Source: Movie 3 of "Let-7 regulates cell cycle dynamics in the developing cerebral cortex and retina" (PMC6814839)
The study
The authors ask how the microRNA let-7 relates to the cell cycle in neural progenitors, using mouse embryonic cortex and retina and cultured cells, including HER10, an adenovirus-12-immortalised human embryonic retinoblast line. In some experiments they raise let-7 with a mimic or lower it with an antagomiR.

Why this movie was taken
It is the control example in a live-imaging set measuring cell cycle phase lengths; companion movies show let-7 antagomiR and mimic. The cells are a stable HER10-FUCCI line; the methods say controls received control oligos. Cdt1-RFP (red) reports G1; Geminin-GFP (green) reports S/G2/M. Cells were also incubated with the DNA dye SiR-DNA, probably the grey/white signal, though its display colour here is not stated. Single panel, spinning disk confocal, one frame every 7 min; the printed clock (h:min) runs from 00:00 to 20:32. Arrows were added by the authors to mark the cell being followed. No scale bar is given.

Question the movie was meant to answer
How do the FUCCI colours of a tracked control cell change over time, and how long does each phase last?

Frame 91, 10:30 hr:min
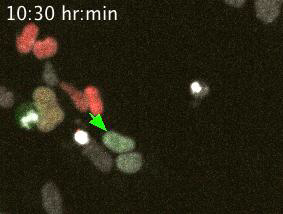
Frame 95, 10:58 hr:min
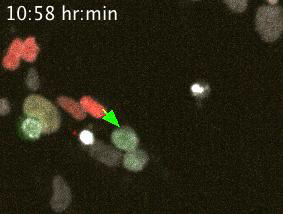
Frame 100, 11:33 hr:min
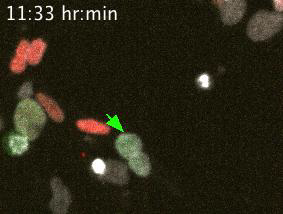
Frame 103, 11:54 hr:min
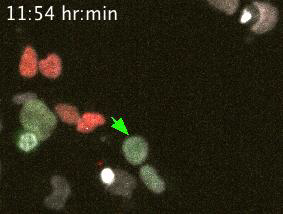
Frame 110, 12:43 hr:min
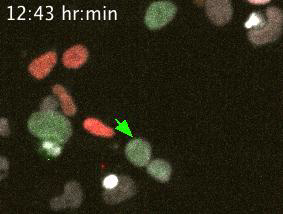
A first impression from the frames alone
A control cell waits about 8.5 h in mitosis with Geminin retained, then separates its DNA into two. Seen: condensed DNA in a Geminin halo from about 09:55-10:02. Two separate masses, without halo, appear only at 18:33-18:40. Other mitoses in the same field take roughly 35-90 min, so the hold is cell-specific and not a general failure. Known: prolonged checkpoint arrest often ends in death or slippage. Separation with loss of Geminin after so long is notable. Inference: the checkpoint stayed on, perhaps from a chromosome or spindle defect, light damage or dye stress. It came off the broad neighbour around 16:55-17:09, about 1.5 h before separating, so a mechanical or contact constraint is a further guess.

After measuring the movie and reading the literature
One cell paused 8.5 hours before dividing
In a control film, one of five dividing cells that could be followed kept its chromosomes condensed and Geminin present (though dimming) for about 8.5 hours, against 35-84 minutes in the other four, and then split its DNA into two masses and lost Geminin within about two frames.

What cannot be tested comes first: these films carry no spindle, kinetochore or checkpoint marker and no dye-free control, so why this cell paused is unknown.

What is seen is firm but is one cell. Of five mitoses followed in this control-oligo field, four went from condensation to separated DNA in 35-84 minutes. The fifth, at the left of the cluster, is wholly in view with condensed DNA and dispersed Geminin at frame 87 and was seen in every frame until its DNA split at frame 160 and lay apart at 161: 73 intervals of 7 minutes, 8 h 31 min. Its contact with the edge comes before that interval and no frames repeat, so an exchange of cells does not explain it.

During the hold the DNA alternates between ring and edge-on plate. A turning metaphase plate is the simplest reading; a prometaphase or monopolar rosette is not excluded. Geminin was kept, but not fully: its halo fell roughly 40-50% before the split. Bleaching or slow degradation could do that, and no bleaching control was run. The remainder vanished within two frames of separation, as in the authors' followed cell. The two masses moved apart and paled, which favours anaphase over slippage or death. But one was lobed, a daughter was irregular, and the masses were not measured against each other, so unequal segregation remains possible.

A checkpoint-type delay is therefore inferred, not shown. Dye or light damage stays a serious rival: cells had 1 uM SiR-DNA with verapamil and were imaged every 7 minutes. Reported light effects are minutes, SiR-DNA to 500 nM left mitotic duration unchanged, and neighbours divided on time, but the dose here was higher. The contact guess is weak: the cell stayed in mitosis 77-91 minutes after parting from its neighbour.

None of the four other films shows a resolved hold of this length. Movie 1 has a cell condensed for at least 4 h when it ends, and also bright masses that look dead or arrested. Movie 2 was only coarsely viewed.

The paper does not report it. Figure 9, the one figure for this experiment, pools S, G2 and M and shows no still from within the hold. The nearest work opened, PMC3149067, describes many-hour metaphase holds, scattering and exit or death after induced arrest. What remains new is a single hold with no arresting drug and no visible scattering: a new case of a known kind, and a caution that a Geminin-positive interval can contain many hours of mitosis.

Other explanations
1. SiR-DNA or light damage set it off, about 35%, not testable here. For: 1 uM SiR-DNA plus 10 uM verapamil, imaged every 7 min; light prolongs mitosis; SiR-DNA damages DNA (abstract); Movie 1, also stained, contains persistent bright condensed masses. Against: four neighbours with the same exposure took 35-84 min; published light effect is 19.8 to 28.8 min; SiR-DNA to 500 nM left mitotic duration unchanged, though the dose here is higher. 
2. Slippage or fragmentation/death, about 12%. For: exit after long arrest can itself give two or three chromatin masses; slow halo fall; one lobed mass. Against: two masses moving apart, steep Geminin loss at the split, paling rather than bright fragments for about 2 h. 
3. Cell exchanged at the edge, under 3%: every frame of the counted interval seen. 
4. Repeated or spliced frames, under 2%. 
5. Contact with the neighbour held it, about 5%: it remained in mitosis 77-91 min after leaving, as long as a whole mitosis in neighbours. 
6. Cohesion fatigue: no scattering seen, but resolution is too low to exclude it.

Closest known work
Nearest opened: PMC3149067 (passages): HeLa and RPE1 cells with induced metaphase extension scatter their chromosomes, stay mitotic 8-25 h, then exit into two or three masses or die. Same: many-hour hold, possible exit in two masses. Left as new: no arresting drug was given, no scattering was visible, and it is one HER10 cell. 
PMC10620154 (opened, passages): blue light prolongs mitosis, 19.8 to 28.8 min in RPE1; same direction, far smaller. 
PMC10509460 (opened): SiR-DNA plus 640 nm light gives severe anaphase bridges, mitotic duration unchanged to 500 nM. 
Abstracts only: PMC5962532 (SiR-Hoechst, DNA damage and G2 arrest); PMC4946878 (prolonged mitosis, 53BP1-USP28-p53); PMC2797498 (pRb loss and mitotic errors). Searches found no report of HER10 mitotic duration.

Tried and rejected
Identity swap (rejected). Duplicate frames (rejected). Polyploid cell (not supported). Release by leaving the neighbour (weak). Field-wide slowdown (not supported by the other four mitoses). 
Repeats: Movie 1, a pink-labelled cell condenses at about frame 214 and stays so to the last frame, 248, rosette to plate to ring: at least 34 frames, 4.0 h, outcome unknown. Also in Movie 1, a bright mass from about frame 92 to beyond 180 is either a long arrest or a dying cell, and a large nucleus that condensed near frame 60 became a lasting bright ball and looks dead; neither was counted, and both suggest a stressed culture. 
Side lead dropped: three Geminin-positive mitoses in Movie 5 (mimic) took about 2-3 h, but a Movie 4 (antagomiR) cell also took about 2 h and a Geminin-negative Movie 5 cell about 1 h, so no treatment claim. 
Not run, with no calls left: bleaching control for Geminin, area of both daughter masses, full-rate survey of Movie 2, and the rest of the halo comparison in a check, which stopped on an error.

